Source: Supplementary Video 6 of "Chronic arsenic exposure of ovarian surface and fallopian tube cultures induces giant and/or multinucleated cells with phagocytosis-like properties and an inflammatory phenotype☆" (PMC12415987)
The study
The authors grow hTERT-immortalised human ovarian surface (OCE1) and fallopian tube (FNE1) cultures from the same donor, expose them to 1 µM sodium arsenite (about 75 ppb) or vehicle for up to six weeks, and follow the cells by live imaging and other assays.

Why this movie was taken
It is the vehicle control for the arsenic-exposed FNE1 movie. It shows FNE1 cells without arsenic, between weeks 3 and 4 of the experiment. Green is presumably GFP from the immortalisation vector (pmig-GFP-hTERT); red is Cytotox Red, a dye that enters cells with compromised membranes. Single field, 1.70 x 1.27 mm, 10x, Incucyte ZOOM, one image every 30 min. The printed clock runs from day 7, 0:30 to day 11, 21:30. Scale bar 300 µm. Cultures in this study were routinely fed every three days and split weekly.

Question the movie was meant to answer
Without arsenic, how do the number, shape, size and survival of FNE1 cells, and their interactions with neighbours, change or stay the same over this period?

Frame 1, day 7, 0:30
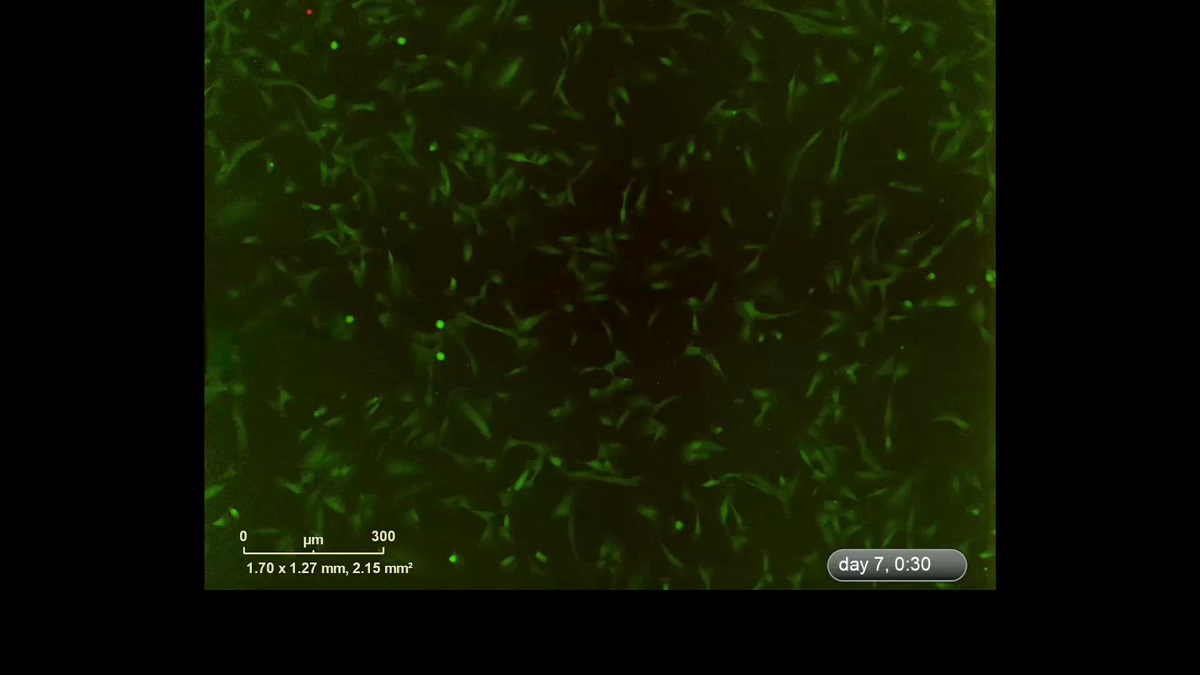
These are fallopian tube epithelial cells kept dividing by hTERT, which maintains their telomeres so that they do not senesce from telomere shortening. In the oviduct, such cells form a cohesive, polarised sheet of secretory and ciliated cells. On plastic with free space, epithelial cells commonly flatten, migrate and divide, then slow as contacts accumulate. This control asks how far FNE1 cells go along that path without arsenite, a thiol-reactive, oxidative stressor, giving the baseline against which changes in growth, shape or death can be judged.

The population is now subconfluent and mostly separate. GFP, presumably from the hTERT vector, fills spindle-shaped and branched cell bodies, many roughly 50–100 µm long, with thin processes that sometimes reach neighbours. Their varied orientations and the gaps between them suggest motile cells with few stable junctions, although dim or GFP-negative cells could occupy some gaps. Scattered compact, bright round cells are probably in mitosis or loosely attached, and a few small close pairs could be new daughters; only later frames can tell. Membrane integrity looks good: Cytotox Red marks essentially one object, near the field's edge, so few dead cells are present, though dead cells that detached and washed away would be missed.

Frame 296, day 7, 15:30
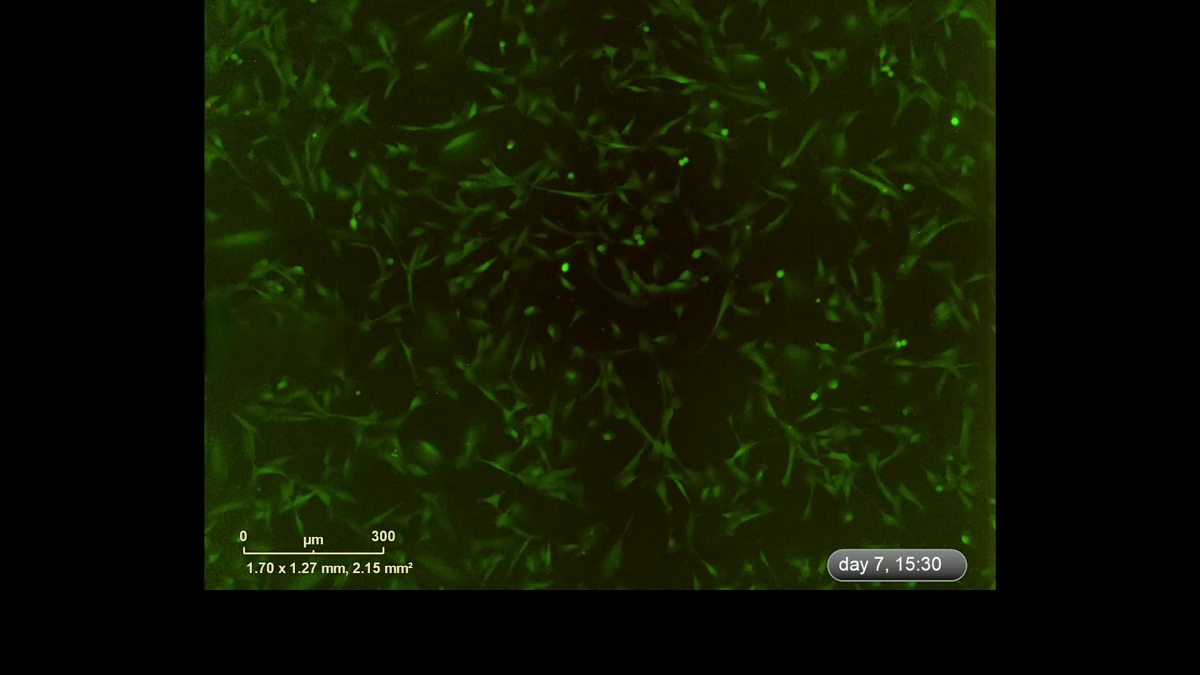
The FNE1 cells are cycling and crawling, and the population becomes denser, by roughly a quarter in 15 h, without closing into a sheet. Spindle and branched cells have rearranged so thoroughly that few can be matched to their earlier positions. This suggests that contacts are brief and adhesion is constantly remade, with actin-driven protrusion at the front and release at the rear. Some cells now touch end to end in loose strands, but wide gaps remain.

Bright round cells appear at new sites and most are gone within about an hour, while more of them sit as tight pairs. That favours mitotic rounding followed by cytokinesis and respreading over the loose attachment considered earlier, although a few stay round for hours. One large, broad oval cell in the upper left is an exception to the reshuffling: it drifts only slowly, and at about 10:00 it contracts to a bright sphere and flattens again within half an hour without splitting, so rounding alone does not prove division. The rise in density fits division, but migration into the field could contribute.

Cytotox Red marks almost nothing beyond a faint spot at the edge, so the round cells mostly have intact membranes, and detectable death is too rare to offset growth.

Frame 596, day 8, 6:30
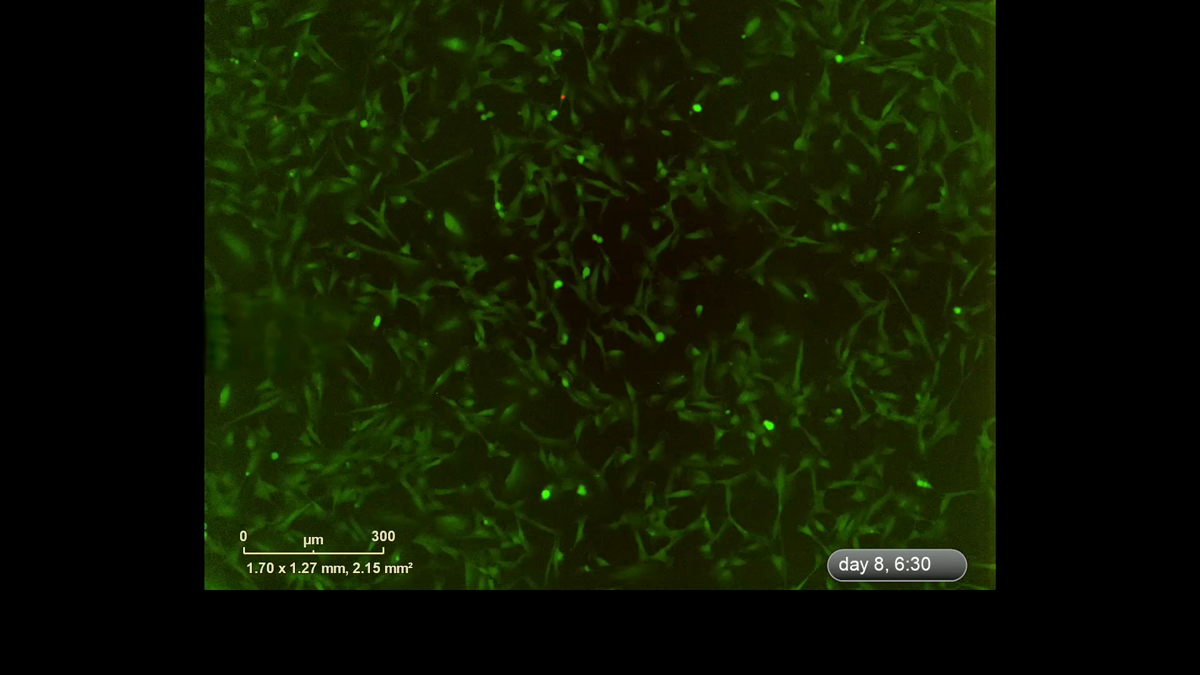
The FNE1 cells keep dividing faster than they are lost, and the extra cells are filling space and meeting neighbours more often. Bright, equal-sized round pairs appear at scattered sites, and most round cells have lost that form within an hour or two. That timing strengthens the case for mitotic rounding, cytokinesis and respreading, and the wide scatter suggests unsynchronised cycling with little sign of contact inhibition yet. A few do not follow this course: one cell near the right edge apparently stays round from about 6:30 on day 7 until about 6:00, far longer than a normal mitosis, so it is probably loosely attached.

Many cells are still spindle-shaped, but more are now short or multipolar, and in places their processes link into loose meshes around open spaces. The meshes rearrange within hours, so adhesion between neighbours probably remains weak compared with the pull of migration. A cohesive epithelial sheet has not formed.

Cytotox Red marks only one or two small objects. One, in the upper part of the field, seems to shift position over several hours, perhaps debris dragged by crawling neighbours. Detectable death therefore remains rare while density rises.

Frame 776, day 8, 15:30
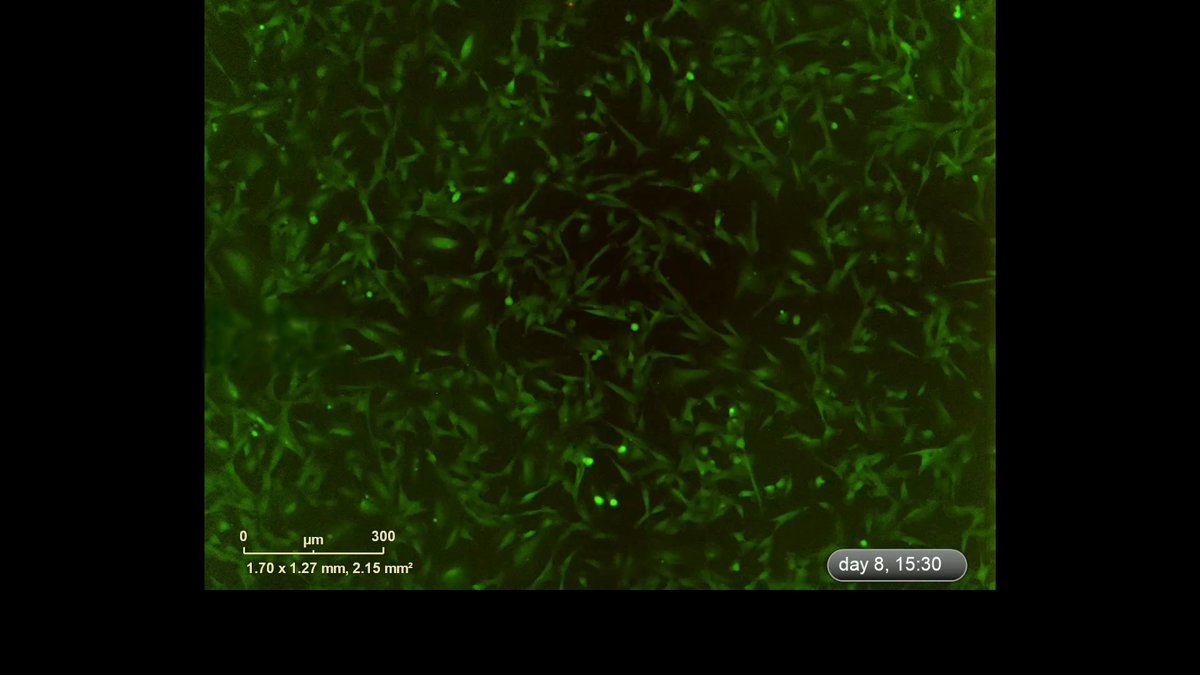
The FNE1 population is still motile, viable and growing, with roughly a tenth more cells after these nine hours, so division continues to outpace loss. Spindle and multipolar cells have reshuffled, and some lie locally parallel or end to end, probably because crowded elongated cells steer along one another. Gaps persist, so contacts still do not hold the cells in a sheet.

The bright round cells are a mixed group. Many come and go as expected for mitosis, but a few low in the field can apparently be followed as round, slowly shifting bodies for six hours or more. The persistent ones are more likely loosely attached or delayed in mitosis. One separates late into two similar round bodies, which could be a division or a parting clump.

These cells exclude Cytotox Red, so their membranes remain intact. The one clear dye-positive object, apparently the same one as before, has moved roughly 200 µm to the field's edge, supporting passive transport of debris rather than new death.

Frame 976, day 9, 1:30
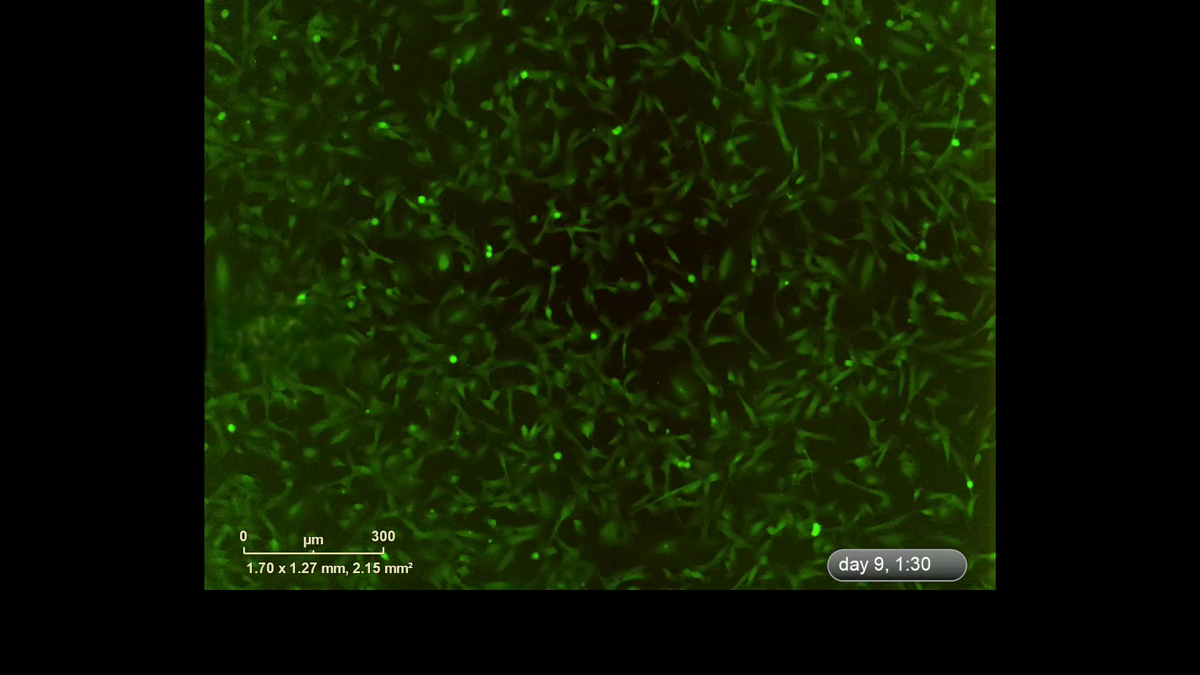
The FNE1 cells are still proliferating and reshuffling, and the field is nearly a tenth fuller, with more short, multipolar cells between the spindles. New bright round cells and tight pairs are scattered widely, most noticeably in the last few hours, which fits continuing unsynchronised division; a single late rise could be chance. The round cells that lingered low in the field are no longer a cluster there by about 22:00. They may have respread, divided or drifted off, so loose attachment versus slow mitosis remains unresolved.

The large, broad oval cell left of centre behaves differently: it stays almost in place for ten hours, turning and shortening, while its neighbours stream past. It can apparently be traced back to the start of the movie, about 49 h, drifting roughly 400 µm in all without dividing. It is probably a slow, non-dividing cell, and its size makes polyploidy or senescence possible, although no nuclear marker shows this.

Contacts still form and break without producing a sheet, and open spaces remain. Cytotox Red now marks no clear object, the earlier one having left view, so detectable death stays negligible.

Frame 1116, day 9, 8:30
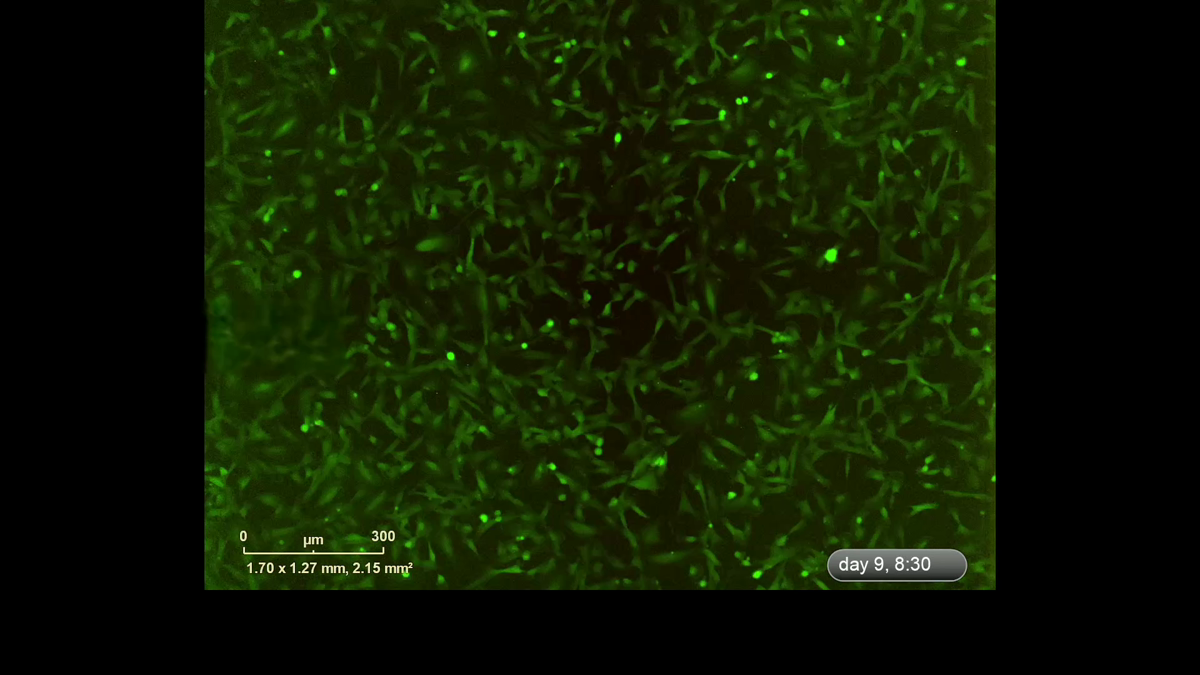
The FNE1 cells go on dividing, and the number of bright round cells noted as rising at day 9, 1:30 rises further, so the late rise was probably not chance. One pair on the right at 1:30 gives way within an hour or so to dimmer, more elongated bodies at the same place, as expected of daughters respreading after cytokinesis.

Not every round cell follows this course. One near the upper right edge can apparently be followed for about six hours, barely moving, so it is probably loosely attached or delayed in mitosis. Right of centre, a large compact body appears at 6:30, turns lobed at 7:30–8:00 and is compact again by 8:30, perhaps a clump of loose cells or one big cell blebbing.

The broad oval cell left of centre still has not divided after about 56 h, strengthening the case for a slow or non-cycling subset. Spindle and multipolar cells keep reshuffling without forming a sheet, with only a slight gain in density. Cytotox Red marks no clear cell, the large body included.

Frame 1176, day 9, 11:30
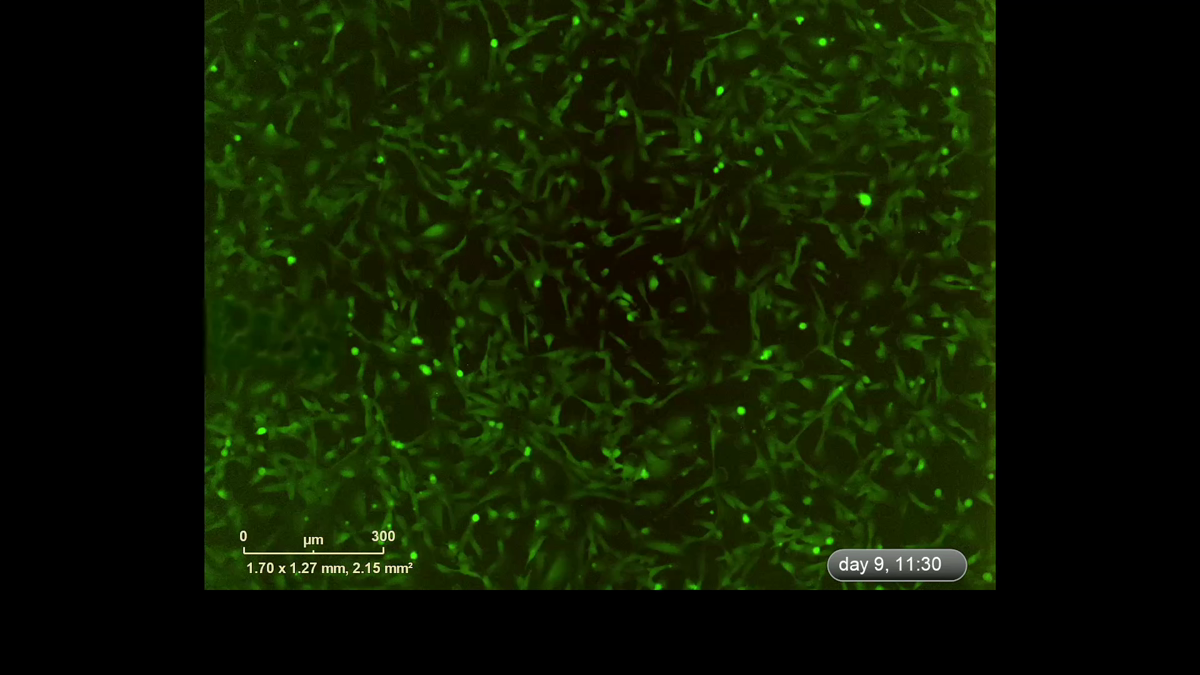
The FNE1 cells are still cycling and migrating, with no clear gain in density over these three hours, so new divisions are only slowly adding to a population that keeps rearranging. Upper right of centre, a single round cell gives way within about half an hour to two small, adjoining round bodies, most simply a cell completing cytokinesis.

The large compact body right of centre has not settled. It moves roughly 140 µm without spreading, so it is more likely a loosely held cell or clump carried by crawling neighbours. The round cell near the upper right edge has now lasted about nine hours, which is long for a normal mitosis and favours weak attachment or mitotic delay. Below the large body, a knobbly cluster with small fragments stays nearly in place; it could be blebbing, but Cytotox Red does not mark it, and early apoptosis can leave membranes intact.

The broad oval cell remains undivided after about 59 h.

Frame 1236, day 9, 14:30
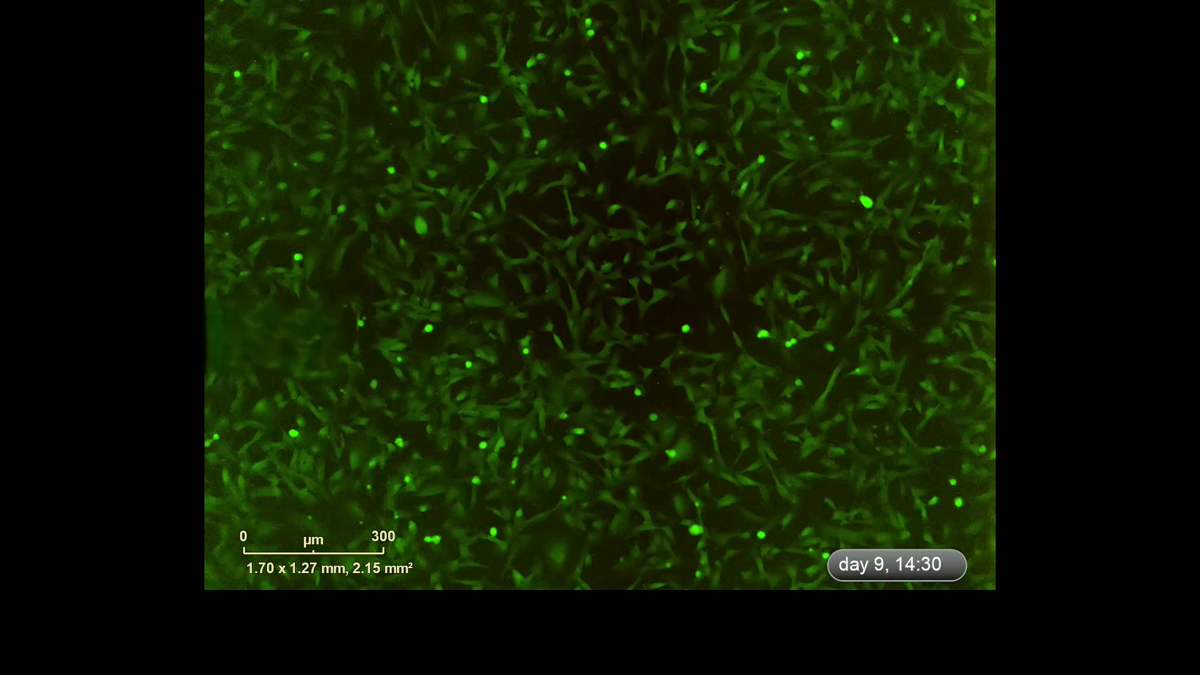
The FNE1 cells keep dividing and migrating, and short, multipolar cells now predominate around the centre, though open spaces persist and any gain in density is slight. Right of centre, a round cell beside the knobbly cluster becomes a close pair by 14:00, consistent with cytokinesis.

The division I described upper right of centre now looks doubtful: those bodies apparently close up into one compact body and drift for at least 2.5 h instead of respreading, so they may be a loose clump. The large compact body has stopped travelling and alternates between lobed and oval outlines, suggesting several loosely adherent cells or surface blebbing. The knobbly cluster sheds or gathers small fragments, yet Cytotox Red marks neither, so membrane rupture is not evident. The round cell near the upper right edge has lasted about 12 h.

The broad oval cell, still undivided after about 62 h, contracts and brightens late. It did so at about 10:00 on day 7 and flattened again without dividing, so it may simply be releasing adhesions; rounding for mitosis remains possible, and its next few hours should tell.

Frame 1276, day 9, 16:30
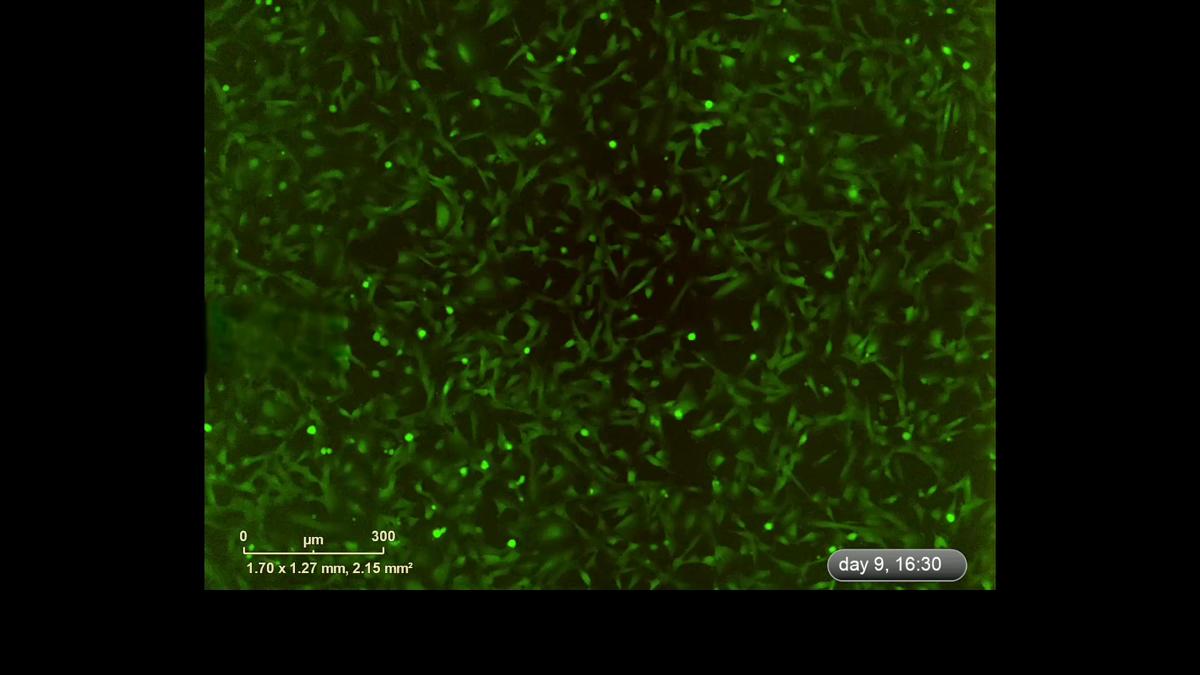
The FNE1 cells keep cycling and rearranging, and several bodies that had seemed loose or sick now reattach. The large compact body right of centre is still a bright oval at 15:30. By 16:00 it has a tapered, dimmer margin, and by 16:30 only a small bright core remains within a broader faint area, as expected if its cytoplasm thins while adhesions form. Whether it is one large cell or a clump is unclear.

The knobbly cluster below it becomes a compact double body at 15:00, then loses its bright rounded form within an hour. The apoptosis I considered is therefore less likely than division followed by respreading. The close pair beside it also dims and elongates.

The broad oval cell left of centre is flatter and dimmer again and still undivided after about 64 h, so its late contraction was probably not mitotic entry.

New round cells and pairs appear elsewhere, density changes little, and Cytotox Red still marks no clear cell.

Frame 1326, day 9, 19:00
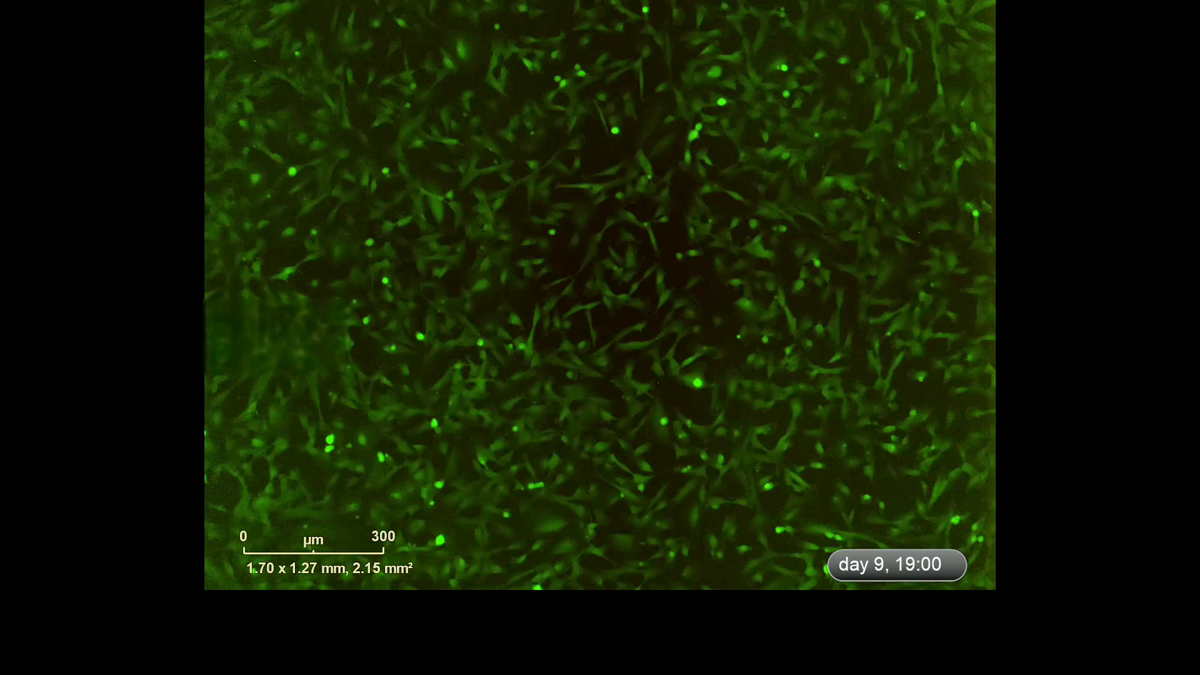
The FNE1 cells keep migrating and renewing contacts, with no clear density gain in 2.5 h. Near the centre, spindle cells come to curve around an open space with a few cells inside. Elongated cells that align on contact can form such swirls without stable junctions, but this one is recent and may not last.

Round cells again behave in two ways. Right of centre, one brightens until 18:00 and is no longer round by 18:30, as in mitotic exit. Others, including one above the centre, stay round throughout. A large bright body below and right of centre remains compact and moves about 80 µm, so it is probably weakly attached or delayed in mitosis. At lower left, a bright pair persists for at least 1.5 h without spreading, leaving division or clumping possible.

A small beaded cluster at lower right could be apoptotic fragments or debris, but Cytotox Red marks no clear cell. The broad oval cell remains undivided after about 66 h.

